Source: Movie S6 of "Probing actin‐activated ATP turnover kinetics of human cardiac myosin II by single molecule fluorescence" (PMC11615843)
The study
The authors develop a miniaturised single-molecule assay of ATP turnover by human β-cardiac myosin. The motor fragment (S1L, fused to eGFP) is expressed in mouse C2C12 myotubes, purified, and chemically cross-linked with EDC to rabbit actin filaments fixed on nitrocellulose-coated glass. There are no cells in the movie.

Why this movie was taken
It is an example recording of the assay with 5 nM fluorescent Alexa 647-ATP plus 500 nM non-fluorescent ATP, which was added so that individual events could be told apart. Single panel, TIRF microscopy, which detects fluorophores held within about 100 nm of the glass. Grayscale is Alexa 647-ATP. The green dots are an overlay marking actin filament positions, not a fluorescence signal. Recorded at about 19.3 frames per second (52 ms between frames, 50 ms exposure) at about 23 °C; the printed clock runs from 0 to 311.48 s, and playback is about 5 times faster than real time. Scale bar 5 µm.

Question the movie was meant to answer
Where does Alexa 647-ATP signal appear relative to the marked filaments, and how does it behave over time?

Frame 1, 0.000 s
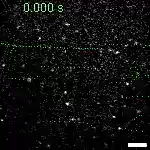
Each motor here is a single human β-cardiac myosin head, chemically tethered to an actin filament on the glass, so it should keep cycling beside its activator instead of diffusing away after detachment. In the normal cycle, ATP binding weakens the head's grip on actin. The head hydrolyses the ATP, and actin then speeds phosphate release, after which ADP leaves and the site is free for another ATP. Alexa 647-ATP becomes visible when something holds it near the surface, so a spot on a filament should last from nucleotide binding until the labelled product leaves, unless the dye bleaches first. Only about 1% of the ATP is labelled, so most turnovers are dark and the visible ones should be well separated.

At the start, labelled nucleotide is already held at scattered sites, as a dozen or more bright spots over a faint speckle that probably combines noise with freely diffusing nucleotide. A few spots lie on or close to the marked filaments, where tethered myosin could be holding them, but many sit microns away. Those probably reflect nucleotide or dye stuck to the nitrocellulose, or stray motors. One 50 ms exposure gives position but no lifetime, so catalytic binding cannot yet be separated from adsorption.

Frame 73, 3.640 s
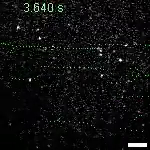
Labelled nucleotide is exchanging at the surface on two timescales. Several sites, including two bright ones well away from any marked filament, lose their signal within about half a second. Others stay occupied for seconds: a spot on the short filament is present at every moment sampled, but so is one off-filament spot above the long upper filament. Another off-filament spot, past that filament's end, lasts to 2.6 s and is gone by 3.12 s. Persistence alone therefore does not identify myosin.

Near the same filament end, two sites about 1 µm apart hold signal for most of this interval. Their brightness flickers without a clear empty period, so they show retention at two neighbouring positions, not rebinding. On the filament below, a bright spot is seen only at 2.6 s and so lasts under about 1 s. That suits actin-activated turnover, which runs at about 3 per second for single skeletal-muscle motors using Alexa-ATP on actin (PMC7806905), though brief adsorption or bleaching would look the same.

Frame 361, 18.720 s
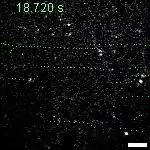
The surface keeps trading labelled nucleotide with solution, but most lasting sites hold it continuously instead of refilling. The two sites at the end of the long upper filament remain occupied to 18.7 s with only momentary dips, as does the spot on the short filament. Off actin, one site well above the upper filament and one nearly 4 µm from the lower filaments also hold throughout, so long retention is a property of the glass too. The earlier long-lived off-filament spot is released at about 8 s.

Separate binding events are clearer on the long lower filament. One position is occupied from about 4 to 8 s, empty for over 6 s, then occupied from 14.6 s onward. In single skeletal motors, dwells of 2 to 5 s were attributed to nonspecific ATP binding to the head, beside faster actin-activated turnover (PMC7806905). A second arrival this soon is unlikely for one head at 5 nM, so neighbouring heads or blinking are likelier.

Near the far-edge filaments, a spot seen only at 8.8 s lasts under about 1 s, and two more light at 18.7 s. These are the better candidates for activated turnover.

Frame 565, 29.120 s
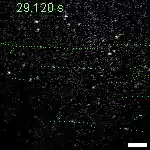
Some nucleotide sites release here, and the briefest signals sit beside actin. The two bright far-edge spots are gone half a second after 18.7 s, and another at 23.9 s, roughly a micron away, is likewise seen in one sample only. Lifetimes under about 1 s at separate positions suit different tethered heads each completing one activated turnover, though brief adsorption would look similar.

Longer holds also end. On the long lower filament, the occupancy that began at 14.6 s ends at about 20 s, after nearly 6 s. The two sites at the end of the long upper filament go dark separately, at about 22 and 24 s, after having been lit since the start. About 2.2 µm beyond that end, a very bright site switches on near 22 s and dims for about a second near 27 s. Labelled ATP should take minutes to find one head, so a blinking dye, a sticky patch or an unmarked piece of actin is likelier.

The short filament's spot has not gone empty since the start, too long for one activated turnover; a poorly activated head or stuck dye would fit. A new off-actin site, 1.3 µm from the line beyond the upper filament, holds from 20.8 s.

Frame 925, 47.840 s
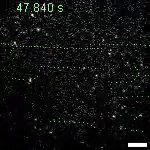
Two neighbouring sites beyond the end of the long upper filament, about 1.4 µm apart, show two different ways of losing signal. One has been lit almost since the start and vanishes in a single step at 43.7 s, as one dye bleaching or one ligand leaving would. The other stays very bright but goes dark repeatedly for half a second to a second. Renewed capture of labelled ATP should take minutes, so dye blinking or a sticky patch is likelier.

The short filament's spot brightens and dims but never empties, so its fluctuation does not show renewed capture. On the small far-edge filament, signal lit since about 28 s roughly doubles from 31 to 37 s, then halves and fades by the interval's end, as if a second binder joined and left.

On the long upper filament, one site is occupied from 34.3 to 39.5 s and another, near its overlap with the line beyond, from 40.0 to 42.1 s. Both fit bound heads releasing nucleotide, but dwells of 2 to 5 s are also typical of nonspecific ATP binding to myosin (PMC7806905). A site nearly 4 µm from any marked filament, lit since the start, holds throughout.

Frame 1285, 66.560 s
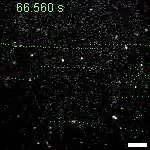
Brief nucleotide occupancy stands out on actin near 57 s. A site on the long upper filament, about 4.5 µm from its end, is lit from 54.6 to 57.2 s; a spot on the marked line beyond appears only at 57.2 s; and one on a far-edge filament lasts from 56.7 to 57.7 s. Lifetimes from under 1 s to about 3 s suit tethered heads completing turnovers, although brief off-actin spots appear at the same time.

Beyond the upper filament's end, a new site lies about 0.8 µm from the blinking one and holds signal from 47.8 to 57.2 s. The blinking site keeps switching, and is dark at 66.6 s, so the two act independently.

On the long lower filament, one site has been held without a break since about 38 s and nearly doubles in brightness in one step at 55.6 s. A second nucleotide bound beside the first would do this, as could a change in one dye's brightness. On the line beyond, a position lit for the first half-minute is occupied again from 61.4 to 66.0 s, the sort of gap that separate captures allow. Off actin, one site about 2.4 µm from a filament holds from 45.8 s, so long occupancy remains a poor signature of myosin.

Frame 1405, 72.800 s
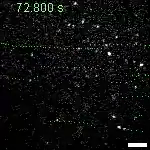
Two long-held actin sites lose signal abruptly in this interval, while several new captures begin on actin together. The short filament's site drops by roughly 40% in one step at 70.7 s and stays lower. It had not gone dark since the start, so at least two dyes probably shared it and one left or bleached. The long lower filament's site, held for about 34 s, goes from its bright level to nothing between 72.3 and 72.8 s. Losing everything at once fits a single dye or ligand better than two independent heads.

About 4 µm along the same filament, a neighbouring site lights from 68.6 s. On the long upper filament one site is occupied from 67.1 to 71.8 s, and at 71.2 s a second lights there, along with one on the line beyond and one on the middle filament. All three are still lit at 72.8 s, so none is a sub-second turnover. Near the lower far-edge filament's end, spots also appear.

Off actin, the blinking site beyond the upper filament is bright at 69.7 s, dark shortly after and bright again at 72.8 s, so blinking can mimic rebinding.

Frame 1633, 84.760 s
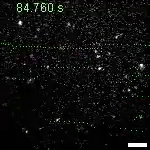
The three actin sites that captured nucleotide together at 71.2 s now give it up: the upper filament's site goes after about 3 s, and those on the line beyond and the middle filament at 75.4 s, after nearly 5 s. These holds are longer than activated turnover but close to the 2 to 5 s phase attributed to nonspecific ATP binding to myosin (PMC7806905). A spot at the lower far-edge filament's end, seen only at 72.8 s, better suits a fast cycle.

Longer occupancy develops elsewhere on actin. The long lower filament's site, lit since 68.6 s, is held through 84.8 s, and a site near the middle filament's end lights at 74.4 s and stays lit. Isolated β-cardiac heads without actin hold nucleotide for over a minute on average (PMC12023885), so poorly activated heads could do this. Stuck dye remains possible, since an off-actin site about 2 µm from the line beyond is equally continuous.

At 84.8 s the middle filament's other end lights. Near the far-edge filaments, an off-actin site repeatedly darkens and relights within seconds, which suggests blinking or several binding sites.

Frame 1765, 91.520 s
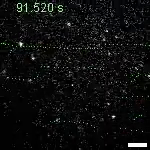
Tethered heads may be completing second-scale turnovers here. Labelled nucleotide at the middle filament's end is held from 84.8 to 85.8 s and lost by the next half-second sample, a dwell of about 1 to 2 s. Midway along the same filament, a spot seen only at 89.4 s lasts under about 1 s. The long upper filament captures nucleotide at a new site at 90.5 s and still holds it at 91.5 s. The shortest is within reach of an activated cycle; the others are several times longer than a typical one, so slow turnover or nonspecific binding to the head also fits.

None of these positions is immediately refilled, as expected when labelled ATP reaches a head only every few minutes.

The long-held sites behave differently. Those on the long lower and middle filaments dim and brighten but do not go empty, and neither does a spot about 0.8 µm below the upper filament, so their fluctuation is not rebinding. Off actin, the site beyond the upper filament's end keeps flashing on and off within seconds, which favours blinking, and one nearly 4 µm from actin stays lit, showing that nonspecific retention continues.

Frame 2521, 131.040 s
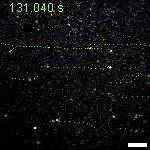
Tethered heads probably account for some of the turnover now visible on the long upper filament. Its bright site at 91.5 s is empty by 92.0 s, a dwell of 1 to 2 s. Others follow at separate positions: one from 107.1 to 112.3 s, where signal also sat at 54.6 to 57.2 s, one for about 1 s at 118.0 s, and one from 125.3 s onward. Rare visits at separated positions, and a return after about 50 s, are what tethered heads sampling 1% labelled ATP should give. Three off-actin spots at 124.3 s show that adsorption looks similar.

The long lower filament's site has been lit since 68.6 s. It brightens in a step at 111.8 s and falls back at 120.1 s, so a second binder probably joined for about 8 s. On the same filament, the position emptied at 72.8 s is occupied again from 123.8 to 126.9 s.

The short filament's site stays at its lower level. Off actin, the spot about 2 µm from the line beyond, lit for two minutes, disappears in one step at 125.8 s, as a single stuck dye would when it bleaches or detaches. The flashing site beyond the upper filament also fails after about 98 s, apart from weak flickers.

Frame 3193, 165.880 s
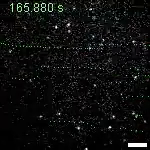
Nucleotide returns to earlier actin positions in this interval, and several long holds end. On the long upper filament, the site lit since 125.3 s weakens after 134 s, is undetectable from about 142 s and lights again at 164.8 s. A gap of over 20 s is shorter than the expected wait of minutes, but chance allows it; a second head nearby or adsorption also would. That filament's end holds a steady signal from 134.2 to 147.7 s.

The long lower filament's site, held for 70 s, vanishes in one step at 138.8 s. About 4 µm along, the position occupied earlier in the movie is lit again from 150.8 to 161.7 s. Holds of 10 s or more suit a poorly activated head or slow release better than activated turnover.

The middle filament's site does not go dark. It nearly doubles at 143.5 s and falls back at 156.0 s, as if a second nucleotide bound beside the first for about 12 s.

Off actin, most spots in a burst at 136.8 s are lost by 142.5 s. One site lit since the start disappears in one step at 157.6 s, while a new one 4.5 µm from actin lights at 143.0 s and holds. Location and lifetime together still do not isolate catalysis.

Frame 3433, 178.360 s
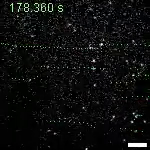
Tethered heads on one far-edge filament may be taking up labelled ATP at neighbouring positions. One site holds signal from 166.9 to 177.8 s, a second about 1.3 µm along joins at about 170.6 s, and at 178.4 s mainly the second remains. Separate heads would explain this handover, though stuck dyes could also go dark independently. Dwells of about 8 to 11 s are nearer to unactivated than to activated turnover of Alexa-ATP in skeletal motors (PMC7806905).

On the long upper filament, the site that relit at 164.8 s is occupied at every sample, again too long for one well-activated turnover. Near the start of the marked line beyond it, a site dimly lit since about 160 s brightens almost threefold in one step at 175.2 s, as if further nucleotide bound beside the first. The middle filament's long-lit site stays occupied.

Off actin, one site about 2 µm below the lower filament releases after about 8 s, at 173.7 s, while another 4.5 µm from the middle filament persists without a break, so nonspecific retention still overlaps these lifetimes.

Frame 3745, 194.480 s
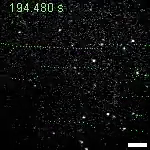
Tethered heads, or something stuck beside them, give up two long-held nucleotides here while other actin sites capture briefly. On the long upper filament, the site lit since 164.8 s is last occupied at 184.6 s, after about 20 s. The middle filament's near-end site vanishes in one step at 189.3 s, having been lit for about 115 s. Twenty seconds is plausible for a poorly activated head; nearly two minutes in one unbroken hold is more easily explained by stuck dye that bleached or left, or by a slow head in the tail of the distribution.

Shorter events suit turnover better. Elsewhere on the middle filament, one position is lit from 185.6 to 187.2 s and again from 192.4 to 194.5 s, and the far end for about 1 s from 187.2 s. A lone head is unlikely to refill within 5 s, so the repeat suggests neighbouring heads, blinking or a sticky patch.

At the start of the line beyond, signal falls back to its dimmer level near 187 s and brightens again at 190.8 s without clearly emptying. A far-edge filament site switches on at 183.6 s and stays lit.

Off actin, a site about 1 µm from the line beyond nearly doubles in one step at 186.7 s, so stacked occupancy is not specific to actin.

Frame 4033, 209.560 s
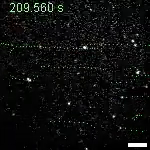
Tethered heads on the long upper filament may be taking up labelled ATP at several separate positions. One site holds nucleotide only at 199.7 s, so it lasts under about 1 s and is a good single-turnover candidate. About 5 µm along, nucleotide is captured at 202.3 s and held to 209.6 s; the same position was occupied at 54.6 and 107.1 s. Visits tens of seconds apart at one place fit a tethered head meeting rare labelled ATP, although this dwell is long for one activated cycle. At 207.0 s a neighbour about 1 µm away lights briefly too.

On the line beyond, the site near its start falls to its dimmer level at about 196 s but is not lost. Further along, signal lasts about 1 s from 200.2 s, and a site close by holds from 206.4 s.

The short filament's long-lived site brightens sharply in one sample at 209.6 s, with the extra light displaced by about half a micron. That supports a second binder beside the first over one blinking dye.

Off actin, one bright site is seen only at 207.0 s, while another 4.5 µm from any filament stays occupied throughout. The glass therefore still mimics both brief and slow turnover.

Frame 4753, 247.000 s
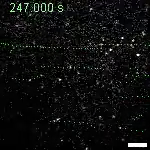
Tethered heads on several filaments may be taking up and releasing labelled nucleotide. On the long upper filament, the site lit since 202.3 s goes dark in one step at 218.9 s, after about 16 s. Around a far-edge filament, three sites light within a few seconds of each other: one until 222.0 s, one from 221.0 to 224.1 s, and one at 222.0 and again near 224 s. Dwells of about 1 to 4 s at separate positions are what heads turning over independently might produce.

Slower holds begin on two filaments: one on the line beyond the upper filament at 233.5 s and one on the middle filament at 236.6 s. Both are still lit at 247.0 s. The short filament's long-lived site stays occupied, while about 1 µm beyond that filament's end a spot comes and goes from about 238 s.

At 247.0 s several spots gather on and within about 3 µm of the line beyond, many off actin. Two off-actin sites also change in single steps: one about 1 µm from that line loses nearly half its signal at 211.6 s, and one 4.5 µm from the middle filament, lit for 78 s, vanishes at 221.0 s. Stepwise loss therefore occurs without marked actin as well.

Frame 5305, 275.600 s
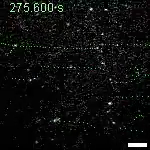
Two of the longest nucleotide holds on the glass end here, while a temporary loss of detection briefly mimics release everywhere. Off actin, a site 1.3 µm from the line beyond the upper filament vanishes in one step at 250.6 s after about 230 s, and the one nearly 4 µm from any filament does so at 274.6 s, having been lit since the start. Basal turnover of a β-cardiac head averages over a minute (PMC12023885), so holds this long and single-step are better explained by stuck dye bleaching or detaching.

On that line, a site held since 233.5 s is also lost in one step at 266.2 s, after about 32 s.

From about 264 to 270 s, the persistent sites on and off actin dim together and then recover. A slight focus change is the likely cause, so the short filament's dimness then is not release.

New captures follow on actin. A position on the line beyond, also lit at 247.0 s, holds from 268.8 s, and one on the long upper filament from 269.4 s. Another there lasts only about 2 s from 272.0 s, a better turnover candidate. The long lower filament's start, occupied at two neighbouring positions, looks elongated.

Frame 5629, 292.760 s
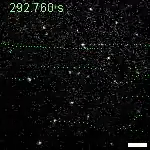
Nucleotide is held at two sites beside the end of the long upper filament, only one of which is on marked actin. The on-filament site lights at 286.0 s. Just over 1 µm from it, a second becomes bright at 290.7 s, but it lies about 1 µm off both marked lines, so the pair is not two heads on one filament.

Several actin holds end first. At the upper filament's end, a spot lit since 275.1 s lasts until 287.0 s, and a neighbour disappears after little more than a second, which better suits a turnover. Nearer the filament's other end, one site is released at about 283 s after 14 s, and another is held from 277.7 to 283.9 s. Such dwells suggest poorly activated heads or slow release if they are myosin.

From about 287 to 290 s the persistent sites all dim, some by half or more, and return by 291 s. Their shared timing points to focus, so neither the short filament's site nor the long lower filament's start shows renewed capture here. The off-actin site 9 µm away dims and recovers with them.

A bright off-actin site nearly 4 µm from actin, lit since 274.6 s, is finally lost by 291.7 s.

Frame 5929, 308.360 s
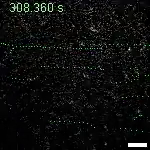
Some actin sites release labelled nucleotide before a shared dimming makes later losses unreadable. The long upper filament's site, lit since 286.0 s, is gone by about 297.5 s. The long lower filament's start and a site on a far-edge filament, each lit for over half a minute, are both last seen at 300.6 s, together with a middle-filament site that had lasted about 4 s. These losses are probably genuine release or bleaching, because other long-lived sites stay bright then.

From about 305 to 308 s the remaining persistent sites dim together, by roughly a quarter to more than half, on actin and off. They include the short filament's site, the start of the line beyond, a far-edge site, and off-actin sites about 6 and 9 µm away. The off-line member of the pair near the upper filament, bright until 304.7 s, dims with them. Some spots look diffuse, so focus drift is the likely cause; ATP depletion or a change in motor activity would not blur and dim unconnected sites at once.

One compact spot about 1 µm off the line beyond, weak near 304 to 306 s, is bright at 308.4 s, so surface-held nucleotide is still detectable.

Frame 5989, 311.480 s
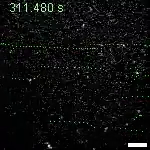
Detection recovers, showing that the preceding fall was not ATP depletion. Sites that had dimmed together, including the start of the line beyond, the long-lit far-edge site and the off-actin site about 9 µm away, all brighten again from about 308.9 s. The short filament's site rises well above its level before the dip, so an additional labelled nucleotide may have bound there too.

The spot near the upper filament that is bright at 308.9 and 309.4 s and gone by 309.9 s is not a brief turnover. It is the off-line member of the earlier pair, lit since 290.7 s and only dimmed by focus, so it held signal for about 19 s, some 1 µm from marked actin, and then went dark.

Two on-actin events are better candidates for tethered heads. A weak spot on the middle filament lasts about 2 s from 308.9 s, and the line beyond captures nucleotide at a new position from 309.9 s, though its release goes unseen.

The glass offers lookalikes: a spot 2 µm off the line beyond is seen only at 311.0 s, while one about 6 µm from actin persists from 308.9 s.

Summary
Each cross-linked β-cardiac myosin head should bind ATP, hydrolyse it, release phosphate and ADP faster because actin is beside it, and then wait for another ATP. With about 1% of ATP labelled, each head should light only every few minutes, and its spot should last until labelled product leaves or the dye bleaches.

Labelled nucleotide is captured and lost throughout, on and off actin. Brief on-actin events include the middle filament's end at 84.8 to 85.8 s, the long upper filament at 90.5 to 91.5 s and a single sample at 199.7 s. Other sites hold steadily and go dark in one step: one on the middle filament from 74.4 to 189.3 s, one on the long lower filament from 68.6 to 138.8 s, and an off-actin site from 0 to 274.6 s. Near 266, 288 and 307 s, persistent sites everywhere dim together and recover, so these dips are probably focus, not ATP depletion.

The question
Alexa 647-ATP signal is enriched on the marked filaments but not confined to them. Resolved events are about 2.4 times denser per area within roughly 0.3 to 0.4 µm of the marked lines than along the same lines shifted by 2 to 5 µm, and about three times denser for events over 1 s. Yet about four in five events lie off marked actin. On actin the median dwell is about 2.6 s, against 1.0 s elsewhere, sampled every 0.52 s. Both populations include single-sample flashes and holds of over a minute. The 0, 66.56, 131.04 and 247.00 s frames show signal on the short filament and at an off-actin site nearly 4 µm from marked actin.

Enrichment supports tethered myosin as one source. It does not identify catalysis in any single event, because no motor-free control is shown, and the overlay and video compression make faint flashes uncertain. Half-second sampling also misses many activated turnovers, about 3 per second in comparable skeletal-motor experiments (PMC7806905).

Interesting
First, the short filament's site is never clearly empty, apart from dimming with focus, and loses about 40% of its signal in one step at 70.7 s. Several dyes or heads at one place would explain this; I am confident of the step, not its cause. Counting eGFP bleaching steps and chasing with unlabelled ATP would test it.

Second, some off-actin sites stay lit for 1 to 4.5 minutes and then vanish within half a second. Stuck dye or fluorescent contaminants, known hazards of this assay (PMC7806905), fit best. Motors adsorbed to glass, as described for the study's companion Movie S5, or unmarked actin are alternatives. eGFP colocalisation and surfaces without myosin would distinguish them.

Third, many on-actin holds last 2 to 20 s, longer than activated turnover. Nonspecific ATP binding to myosin (2 to 5 s in PMC7806905) or poorly activated heads could explain them; confidence is low. Full-frame-rate dwell times at eGFP-positive sites, compared across laser powers and with mavacamten, would test whether myosin sets the duration.

